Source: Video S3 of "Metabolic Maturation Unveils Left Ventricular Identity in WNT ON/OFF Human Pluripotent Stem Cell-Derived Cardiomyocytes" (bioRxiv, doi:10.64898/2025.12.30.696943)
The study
The authors differentiate human pluripotent stem cells towards cardiomyocytes in flat (2D) culture by switching WNT signalling on with the GSK-3β inhibitor CHIR99021 (CHIR) for the first 24 h, then inhibiting it with IWP2 from day 3 to 5. They test how CHIR dose affects differentiation and which cardiac cell types are made.

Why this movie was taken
It belongs to a set of three movies of day 14 cultures started with 6, 9 or 12 µM CHIR; this one is the 12 µM culture. The cells are most likely the FN2.1 human induced pluripotent stem cell line, though the movie legend does not name the line. It is greyscale transmitted-light imaging with no fluorescent marker, a single panel inside a black border. The first and last frames show different-looking areas, so the movie may cut between fields of view. Many frames are repeats. No clock or scale bar is visible in those two frames; frame interval, playback speed and scale are not stated.

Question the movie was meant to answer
Do the cells in this culture show any spontaneous contractile movement at day 14, and if so, where and how extensively?

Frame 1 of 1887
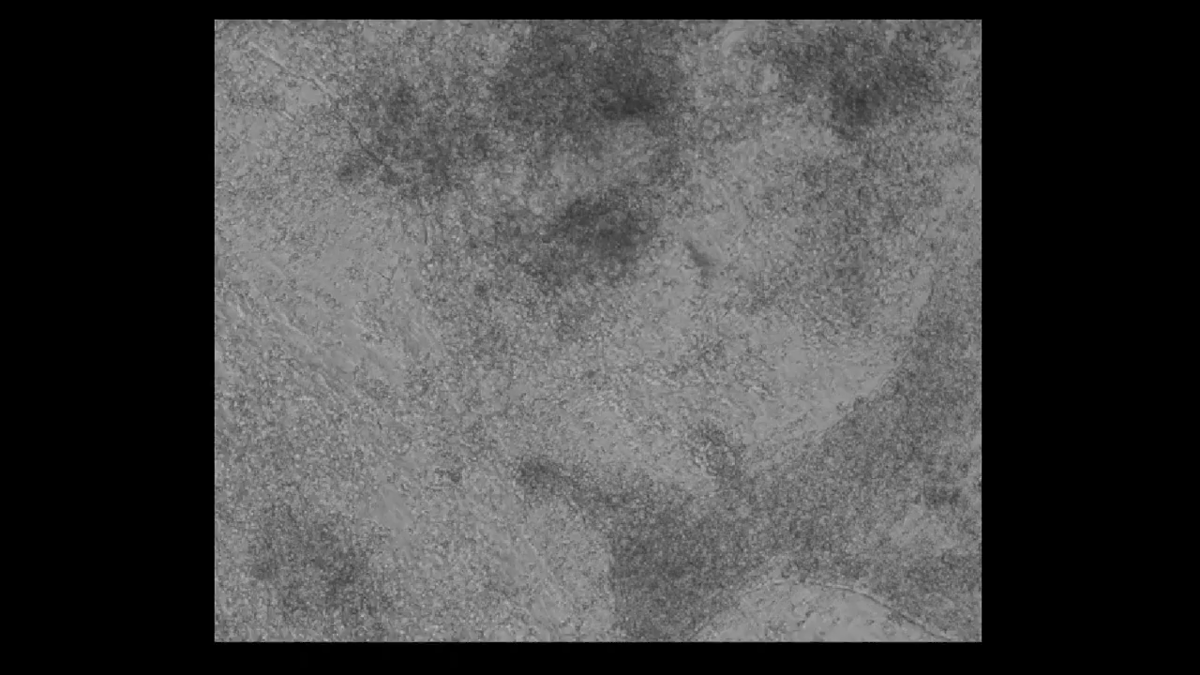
By day 14 this culture has become a confluent, uneven tissue, but a single still cannot tell us whether any of it beats. The cells have piled into dense ridges and mounds that block more transmitted light, separated by thinner, flatter sheets. In places the sheets carry parallel streaks, probably aligned cells or matrix under tension, and a smooth curved edge borders one thin area. Without a marker, none of these regions can be identified as cardiomyocytes, and the mounds could equally be stromal or other mesodermal cells.

In this type of protocol, CHIR blocks GSK-3β, stabilising β-catenin and driving pluripotent cells into mesoderm; IWP2 then stops WNT secretion by inhibiting Porcupine, which favours cardiac fate. Too strong an early WNT signal can push mesoderm toward non-cardiac fates, so 12 µM tests the high end of the dose range.

In other cultures, young cardiomyocytes fire spontaneously through pacemaker currents and calcium cycling; each calcium rise drives actin–myosin shortening in sarcomeres, and gap junctions spread the beat. What to look for here is brief, repeated, local shortening with relaxation, and whether it stays in isolated patches or spreads in synchrony. Neighbouring non-muscle cells could also be tugged passively.

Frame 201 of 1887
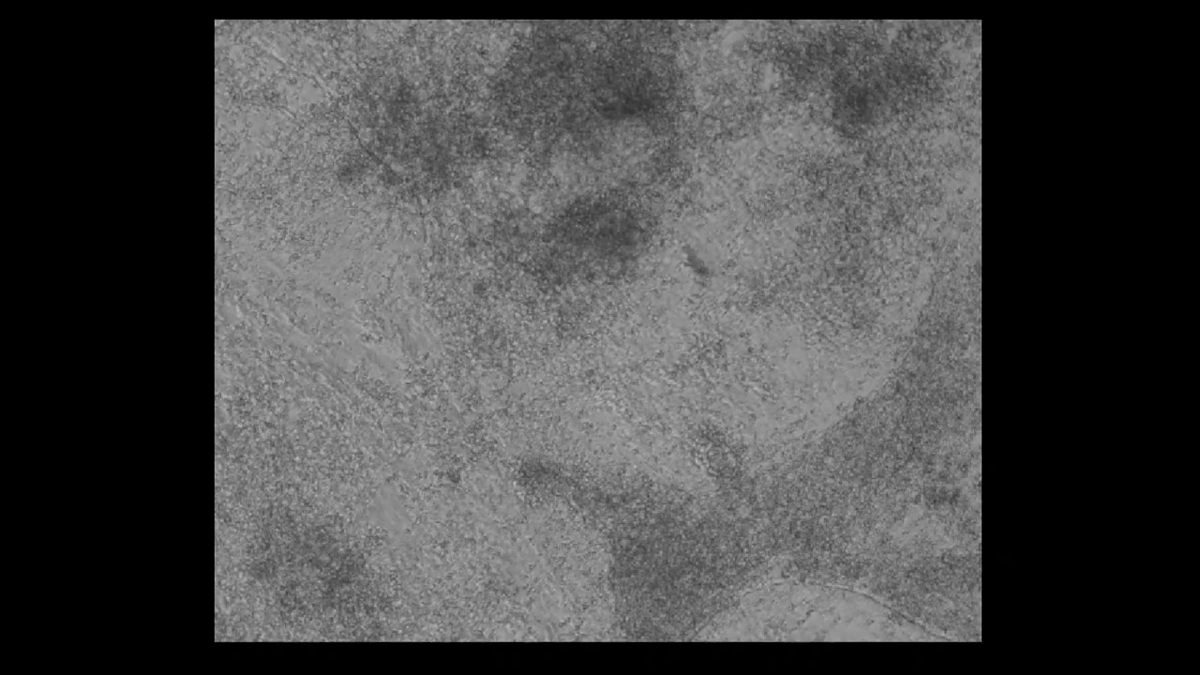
This tissue beats, weakly but regularly. About every 32 frames the mounds and the streaked sheets between them are tugged out of place and back, then lie still until the next tug; six such cycles follow one another with almost the same timing. The movement is tiny, at most about 0.4% of the field width, so it is easily missed by eye. It is a deformation and not a shaking dish: the tissue by the smooth curved border stays fixed while the rest moves, and the mound in the far corner is drawn inward as the streaked sheet beside it moves the opposite way, so the cells between them shorten and then recoil.

Cardiomyocytes that fire spontaneously, with electrical coupling between them, are the likeliest cause, since non-muscle cells rarely contract and relax this quickly and evenly. Which cells are active and which are towed cannot be told without a marker, and the small excursion fits few cardiomyocytes, weak ones, or stiff layered tissue holding them back. The small dark strip beside the central mound is carried along with each beat. It also darkens gradually over the interval, probably as loosely attached material settles or shifts focus.

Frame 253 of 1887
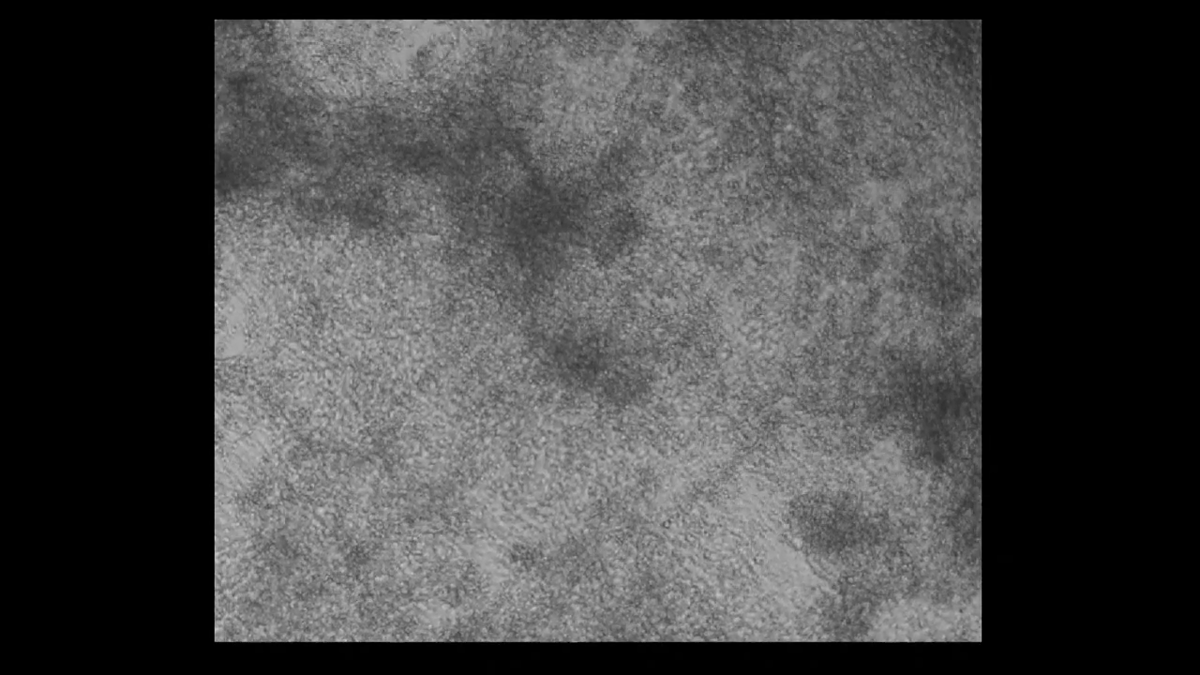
The tissue itself did not make this large change: the dish was moved to a different area, and the whole field smeared uniformly along one direction during the move, which contraction of separate patches would not do. In the new area the culture is again thick and confluent. Cells have accumulated into a branching, dense ridge with smaller mounds nearby, surrounded by a granular sheet with few smooth gaps. Once the view settles, the ridge, mounds and sheet briefly keep their spacing, and no patch shortens and relaxes.

The layered growth seen earlier therefore extends to at least a second region, but density alone does not identify muscle. The still moment is much shorter than the 32 or so frames between the beats just seen, so it may simply be the pause between two beats. These cells could equally be mostly non-cardiac mesodermal derivatives, and the area needs watching for at least one full interval before it can be scored.

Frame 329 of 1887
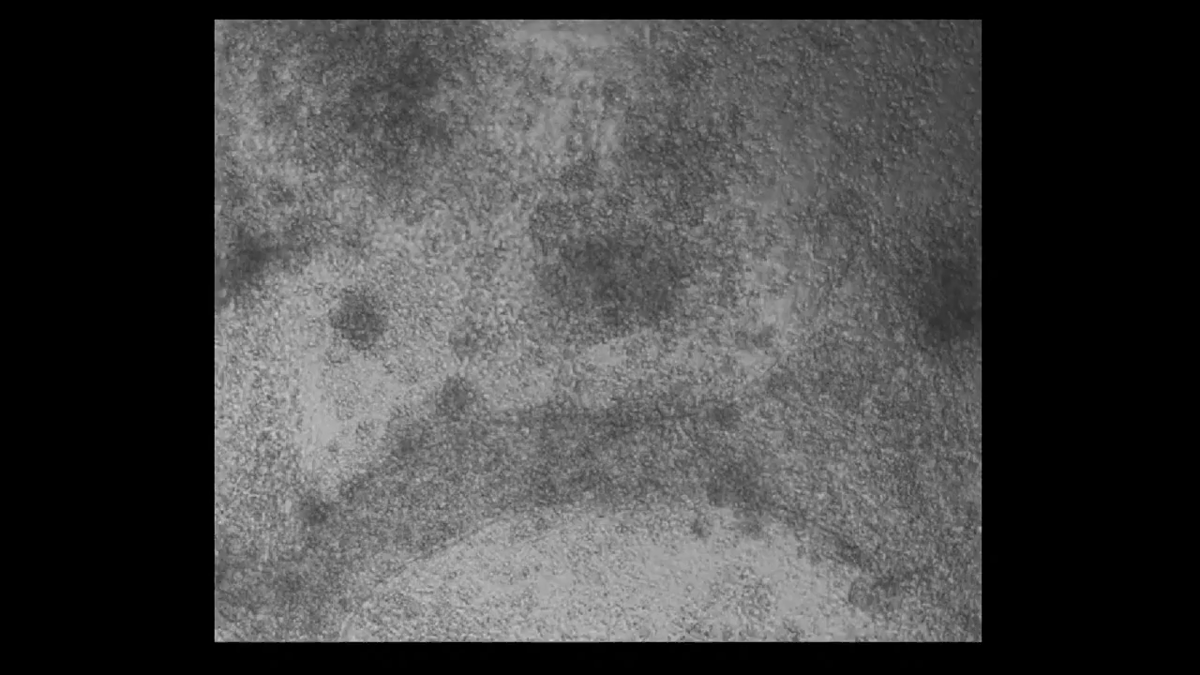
The ridge area also beats faintly. Twice before the dish moves again, about 32 frames apart, the ridge, its satellite mounds and the granular sheet are pulled a little way, swing slightly past their starting positions and settle. The excursion is at most about 0.5% of the field width, largest near the small mounds at one side of the ridge, while parts of the sheet barely move. The interval matches the first area, which suggests that the two regions are paced alike, although they were not seen at the same moment. The thick ridge therefore does not stop the tissue beating, but it may limit how far it moves.

The later changes come from the dish being moved across neighbouring tissue: a mound, and then a small round cluster, can be followed as they shift across the view, so the cells did not rearrange. The newly reached tissue is also patchy. Cells form broad mounds and compact clusters, and a thick band arches around a thinner area with a smooth, curved border. Sustained actomyosin tension in a connected sheet could smooth such an edge, as could a fold or partial lifting from the dish. Non-muscle cells can also generate steady tension, so the arch is not evidence of beating, and this area has not been seen long enough to judge.

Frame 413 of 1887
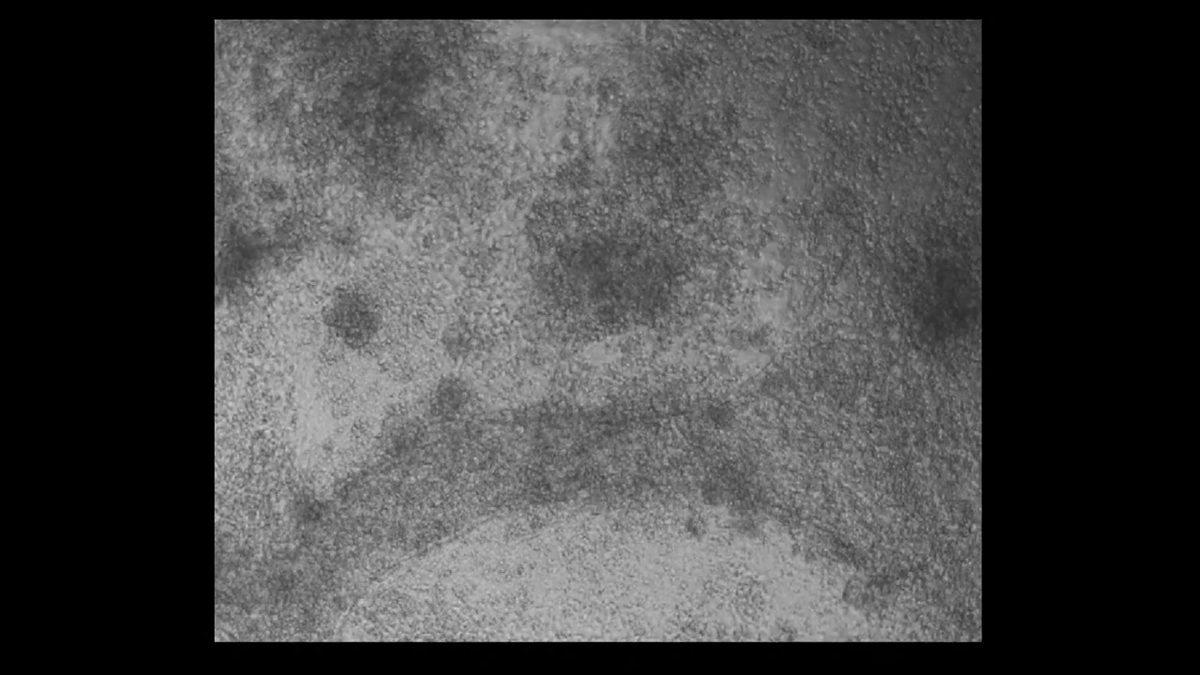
The mounds beat while the arch beside them stays still. After a last small slide of the whole dish, the mound in the far corner and the broad central mound are drawn toward each other and released, twice, about 32 frames apart. They approach by about 1.4% of the distance between them and separate again, so the cells between them shorten and relax. This is a local contraction seen directly, where the earlier areas mainly showed towing. Cardiomyocytes in that stretch are the likeliest cause, though no marker confirms it.

The arching band and the smooth border of the thin area do not flex with either beat. They are probably anchored firmly to the dish, or too stiff or too poorly coupled to the active patch to be towed; a fixed fold would also stay put. Beating here is thus confined to one side of the field and is small, at most about 0.5% of the field width. A slight shift of the whole field late on is dish movement and not part of a beat.

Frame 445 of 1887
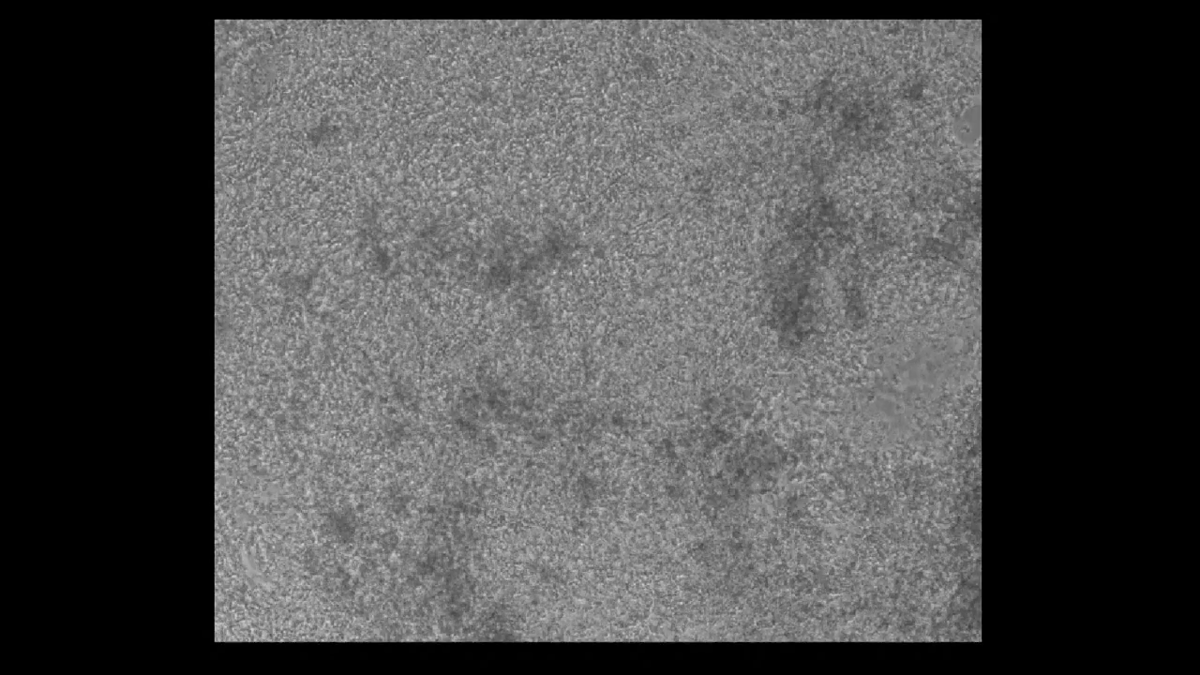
The tissue did not remodel itself here: the dish was moved to a fourth area, with the arch and its thin region sweeping away as a unit and the whole field smearing along the direction of travel. Here the cells form a flatter, more even granular carpet, with small, ragged thickenings in place of the broad mounds and the arching band. A few smooth patches beside the thickenings may be gaps or very thin, spread cells. Piling up is therefore uneven across this culture, probably reflecting local differences in cell number, survival or tension after the early WNT pulse, though the images cannot say which.

The carpet does not come fully to rest before the interval ends. Once the large move is over, separate thickenings still shift by unequal amounts, differing by roughly 1% of the field width, which the dish alone would not produce. This may be part of a beat, but the end of the dish move is mixed in and no full pull and recoil is seen, so it cannot yet be scored.

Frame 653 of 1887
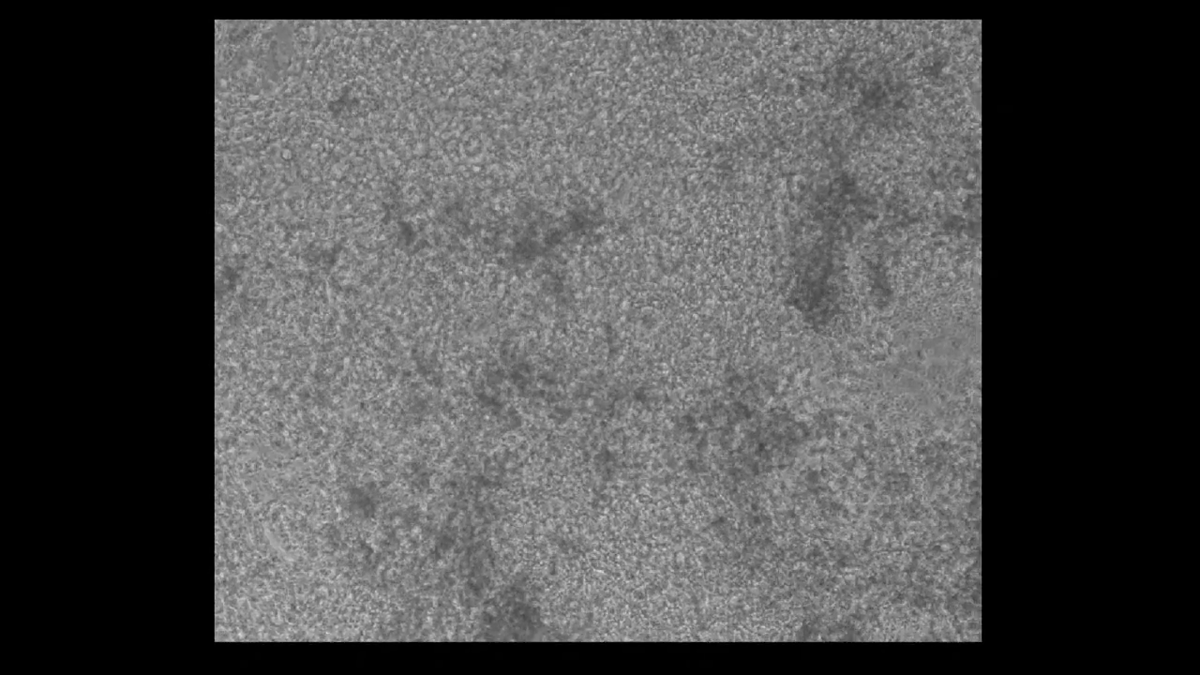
The flatter carpet beats clearly and regularly. Six times, about 32 frames apart, the thickenings and the granular cells between them jerk toward one side, swing back past their resting place to the other side, and settle until the next beat. Movement is greatest along the edge of the field away from the first thickenings, about 2% of the field width, and falls severalfold toward the smooth patch and the far thickenings, which hardly move. That steep gradient, together with full recovery each time, is what a contracting sheet gives and a moving dish does not. One uniform slide late in the interval, when widely separated thickenings move alike, is the dish being shifted.

The excursion is several times larger than in the thicker areas seen before, so a thin sheet probably gives more readily, or more of its cells are muscle. The swing to both sides of rest suggests that different parts pull at slightly different times. In other human cardiomyocyte monolayers on rigid plastic, such multiphasic movement arises mechanically, even when action potentials are alike across the sheet [PMC9299844]. The granules also look rounder late on, probably from a slight focus change.

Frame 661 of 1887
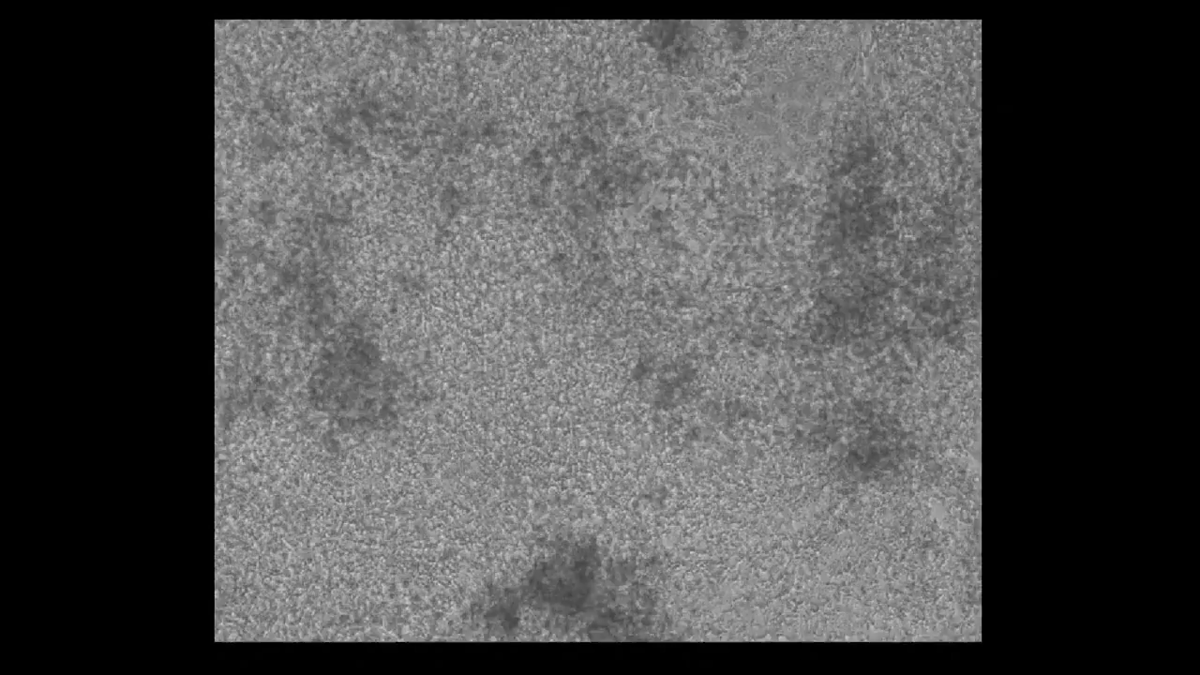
The tissue is carried past the lens by the dish, but a beat is under way at the same time. The smooth patch and the thickenings beside it travel in the same direction, yet not by quite the same distance: the cells farthest from the patch end up displaced by a further 1.5% or so of the field width, so the carpet is stretched or sheared compared with its resting shape. A pan alone would move everything equally. This is the same pattern as in the beats just seen, with movement smallest at the smooth patch and largest away from it. The recoil lies beyond this short interval.

Because these landmarks remain in view, the newly exposed cells belong to the same continuous carpet. Here they gather into broader, denser thickenings separated by even granular sheet, so flat and piled-up growth grade into one another over a short distance. Such patchiness could come from local differences in proliferation, survival or cell-generated tension, but says nothing by itself about which cells are muscle.

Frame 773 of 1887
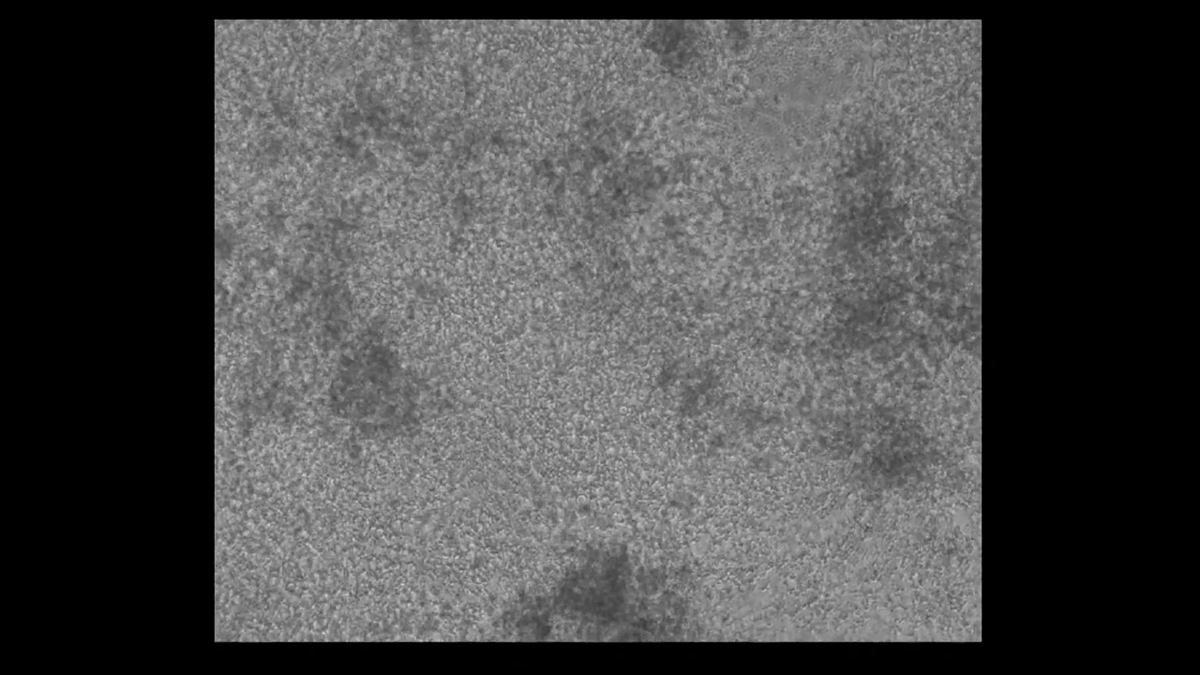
The newly exposed carpet beats with large, regular excursions. Three full cycles follow, about 32 frames apart: the mound farthest from the smooth patch and the small cluster between them jerk sideways, swing back through rest to the other side, and settle before the next beat. The farthest mound travels about 3.5% of the field width, the small cluster nearly as far, and the mound beside the smooth patch about a third of that, while the smooth patch itself hardly moves. Moving the dish would shift everything equally, and a steady drift would not reverse.

The likeliest cause is cardiomyocytes shortening and relaxing in near synchrony, with force passing through cell junctions and matrix to a broad, connected sheet. Displacement grades smoothly from the nearly fixed end to the most mobile one, so many of these cells may be towed passively. The smooth patch probably marks firmly anchored or very thin tissue. No shortening focus stands out, and the strongest pull may lie outside the view. The even interval, the same as in earlier areas, points to pacing by coupled cells and not to twitches of separate cells.

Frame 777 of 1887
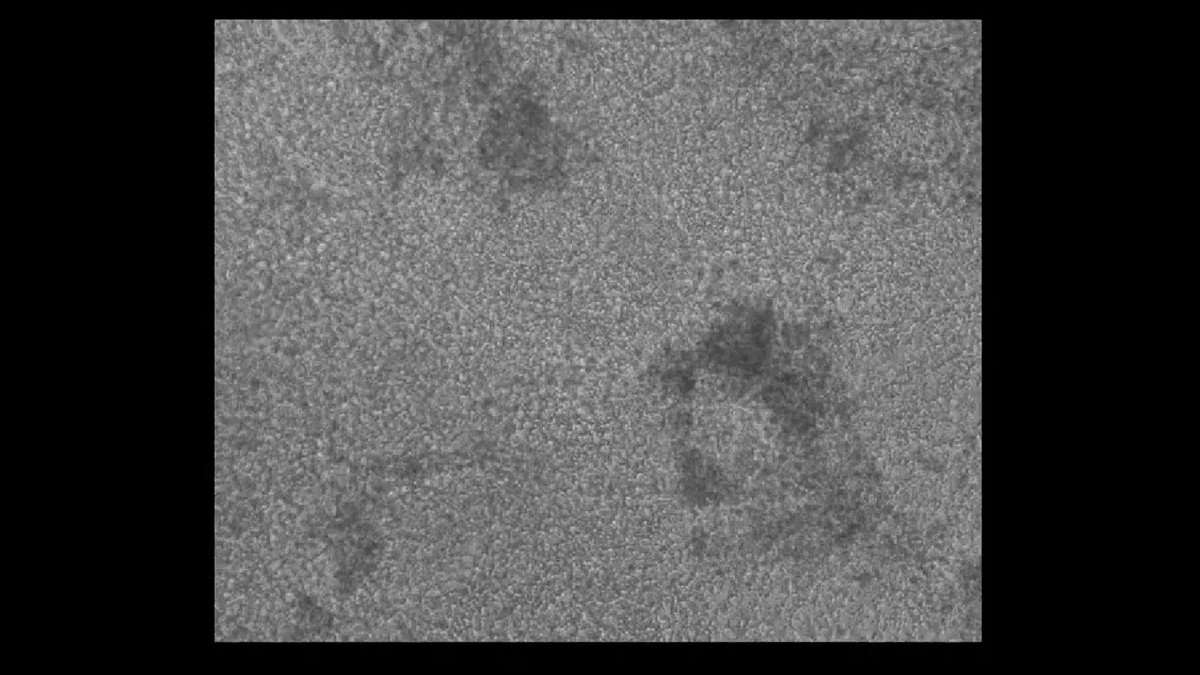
The tissue has been carried along with the dish, so this jump adds no new beat. The mound, the small cluster and the dense mound previously cut off by the edge of view all travel together, over the same distance and in the same direction, and keep nearly the same spacing. The earlier swing moved parts of the carpet by different amounts and reversed, so the argument for contraction there still stands.

The move exposes more of the same sheet. The cut-off mound proves to be one end of a dense, irregular loop of piled-up cells around a thinner granular centre, with looser thickenings beyond it. Cells may have drawn together into this loop under steady tension, or simply accumulated unevenly; fine detail is blurred just after the move.

The pulling muscle, which was not located before, could lie in this newly exposed tissue, but that is a guess until part of it shortens and relaxes while the dish is still.

